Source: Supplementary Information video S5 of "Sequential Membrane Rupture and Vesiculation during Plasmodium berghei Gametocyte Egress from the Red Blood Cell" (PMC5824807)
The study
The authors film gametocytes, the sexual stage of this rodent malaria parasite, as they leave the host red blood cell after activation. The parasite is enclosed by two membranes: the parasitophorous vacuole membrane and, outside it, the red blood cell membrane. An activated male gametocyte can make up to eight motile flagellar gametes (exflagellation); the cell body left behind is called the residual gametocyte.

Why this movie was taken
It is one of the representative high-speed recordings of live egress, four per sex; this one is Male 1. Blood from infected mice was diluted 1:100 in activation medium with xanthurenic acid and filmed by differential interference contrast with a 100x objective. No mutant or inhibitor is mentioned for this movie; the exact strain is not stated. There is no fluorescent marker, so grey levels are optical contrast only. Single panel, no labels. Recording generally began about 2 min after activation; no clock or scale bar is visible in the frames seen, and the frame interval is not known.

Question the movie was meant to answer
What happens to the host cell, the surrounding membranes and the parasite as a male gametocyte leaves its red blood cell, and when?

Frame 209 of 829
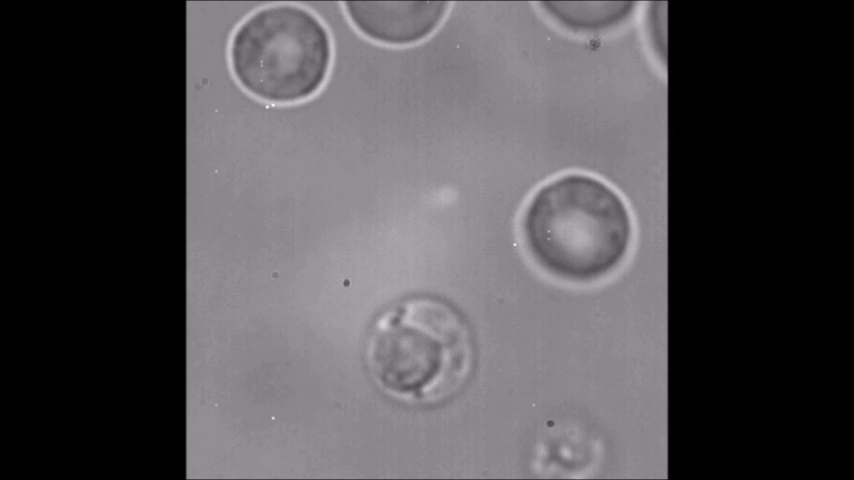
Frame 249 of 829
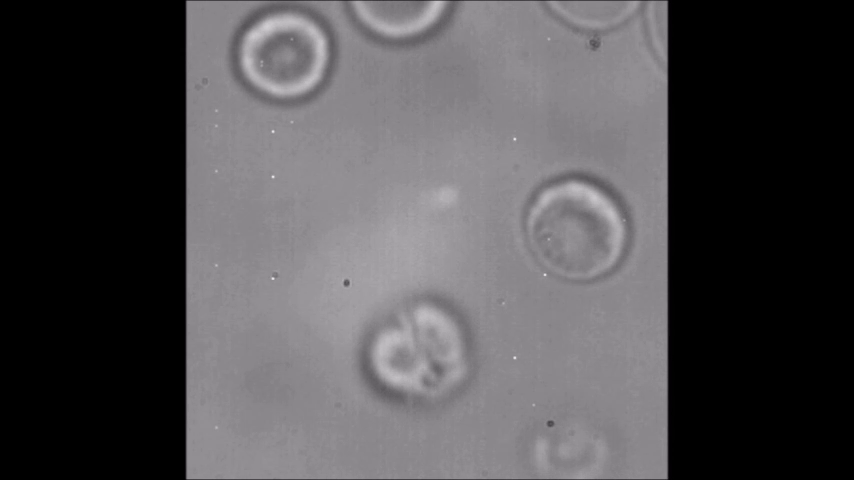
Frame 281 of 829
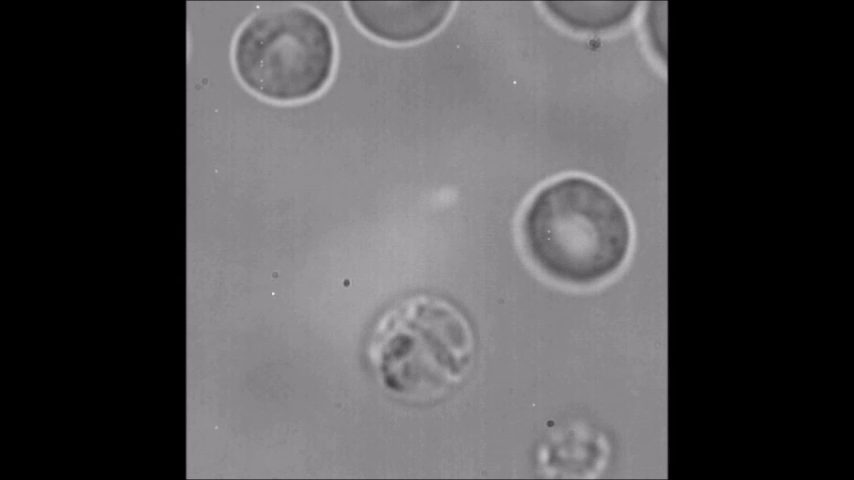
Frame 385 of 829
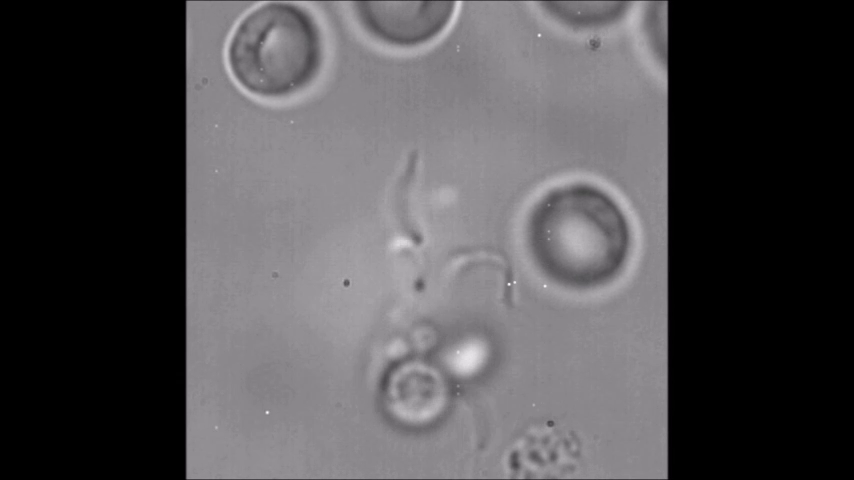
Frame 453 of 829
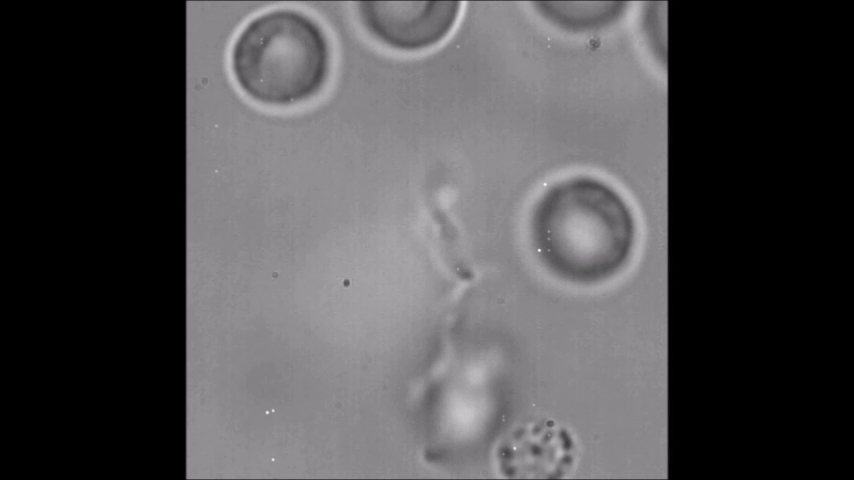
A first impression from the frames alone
First flagellum exits beside the notch, not at the most tented corner; the tented side seems to release a second flagellum later. At frame 308 the host outline is polygonal, with its sharpest corner on the side nearest the neighbouring red cell. By 332 a long flagellum is out, on the other side, next to small round profiles in the notch. At 355 the far compartment is still drawn to a point with a dense spot at its apex. By 379-385 a bent flagellum leaves that compartment and the compartment has become a compact, bright lobe. If mechanical puncture alone set the exit site, the most tented corner should fail first. Inference: a pre-weakened patch lets the first flagellum out, and a second stretch of membrane resists until pierced or slipped off, so flagella may leave through separate openings at different times. Other work implicates secreted perforin-like proteins in male red cell membrane rupture, but the site of weakening is unknown here.

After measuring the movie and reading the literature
First sperm tail leaves beside vesicles, not corner
In one recorded cell, a male malaria parasite's tails push its red cell into a corner that springs back unbroken, and the first tail then leaves on the far side beside a cluster of vesicles, where the paper already places the pore; a second male in which this could be read looked different.

Limits first. None of these movies labels the membrane, so where it was open is untested, and the central event was seen in one cell, in 1 of 5 male movies.

A male malaria gametocyte must get its beating flagella out of a red cell. If force alone opened the cell, the place pushed hardest should fail first. The first reader saw otherwise and proposed a weakened patch for the first flagellum and another opening for a later one.

The geometry of the first exit holds in this cell. A flagellum seems to straighten beneath the rim and draws the outline into a polygon. The right-hand corner reaches 1.11 mean radii, then relaxes by frames 317-319. At 319 the first flagellum crosses a ring outside the rim at 138-141 degrees, about 140 degrees from that corner; the ring was quiet before. The pigment mass keeps its place, so the corner did not swing round. But the lower-left and notch-side outlines turned about as much, and the corner does not face the neighbouring red cell.

The rest needs correcting. The lobe apex at 355 is not the earlier corner; that lobe swells after the first exit. Nor does its flagellum come second: one leaves at the lower right in 345-351. In 375-383 the lobe flagellum is an arch, one limb running towards the notch vesicles, the other ending at the lobe until its tip slides free. The lobe survives as a ball. This looks like a snagged flagellum slipping off; that it used the notch opening is inferred.

Other males give mixed support. Male 2 releases its first flagellum within the vesicle cluster. In Male 3 the outline is pointed at the very place where the flagellum appears, which speaks against a general rule that tented places hold. Its later flagella appear on another side: a second opening, a widened pore or a turned cell. Male 4 and S9 do not test the point.

The source paper already holds the main message: a single pore facing the vesicles in all males, a single flagellum leaving with the vesicles, and egress that does not depend on flagellar movement. Fig. 2c is this very exit. Tenting by axonemes is known in P. falciparum. What is left is one cell's illustration of a corner that recoiled while the exit was elsewhere. Separate openings are possible but not shown.

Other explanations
1. Separate openings for different flagella (first reader): about 15%. For: lower-right exit at 345-351 far from the notch; in Male 3 flagella are at the upper right by 1049 after a first exit at the left. Against: the host rim is breaking up from about 339, so one widened pore explains it; Male 3 may have turned; the lobe flagellum's limb leads towards the notch.
2. The flagellum punctured the membrane at the notch side itself: about 25%. For: notch-side outline turn before exit in Male 1 and the pointed outline at the exit in Male 3. Against: vesicles make that outline irregular; PPLP2 mutants keep motile flagella trapped, according to the paper.
3. Puncture at the tented right corner: under 5% for the first exit. Against: it recoils and the exit is elsewhere.
4. The corner rotated to the notch: under 5%. Against: stable pigment mass.
5. Compression or focus artefact: under 3%. No repeated frames; the focus change at 249-281 comes earlier.

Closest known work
Nearest: PMC5824807 (source, opened in full). Same: single pore beside the vesicles, single flagellum first, flagellar force not required. Left as new: only the description, in one cell, of a corner that recoils before exit elsewhere, and of a late flagellum slipping off a lobe.
- PMC9338275 (opened, passages): P. falciparum light-sheet; in DPY19 mutants axonemes make visible protrusions of the red cell membrane before explosive exflagellation. Same: tenting by axonemes. Differs: species, mutant, no exit-site mapping in the passages read.
- PMC8853644 (opened, passages): P. falciparum microgametocytes leave through a frequently single pore with a spindle pole aligned to it. Differs: the whole cell leaves before exflagellation.
- PMC7522308 (opened, passages): review of PPLP2 in gametocyte exit; no site of weakening in the passages read.
- PMC6766862 (opened, passages): PbSUB1 in male egress; no exit geometry in the passages read.

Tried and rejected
- Point curvature of the raw outline was dominated by vesicle bumps; replaced by turning angle on a convex outline, which is also noisy (24-43 deg turns in 285-301).
- Angles after about 323 are affected by the flagellum and the moving cell; coarse direction only.
- Ring signal after 335 mostly reports the lobe; not used to time later exits. It does not show the lower-right exit, which rests on the images.
- Doubled lines at the notch at 345 and 369 may be two flagella or an optical or compression double; no count is claimed.
- My earlier reading of Male 3 as support was narrowed: its points at the lower right or bottom (841, 981) come after the first exit, when a pore is already open, and at 681-697 it is pointed at the exit.
- The identity of the smooth lobe was not resolved.

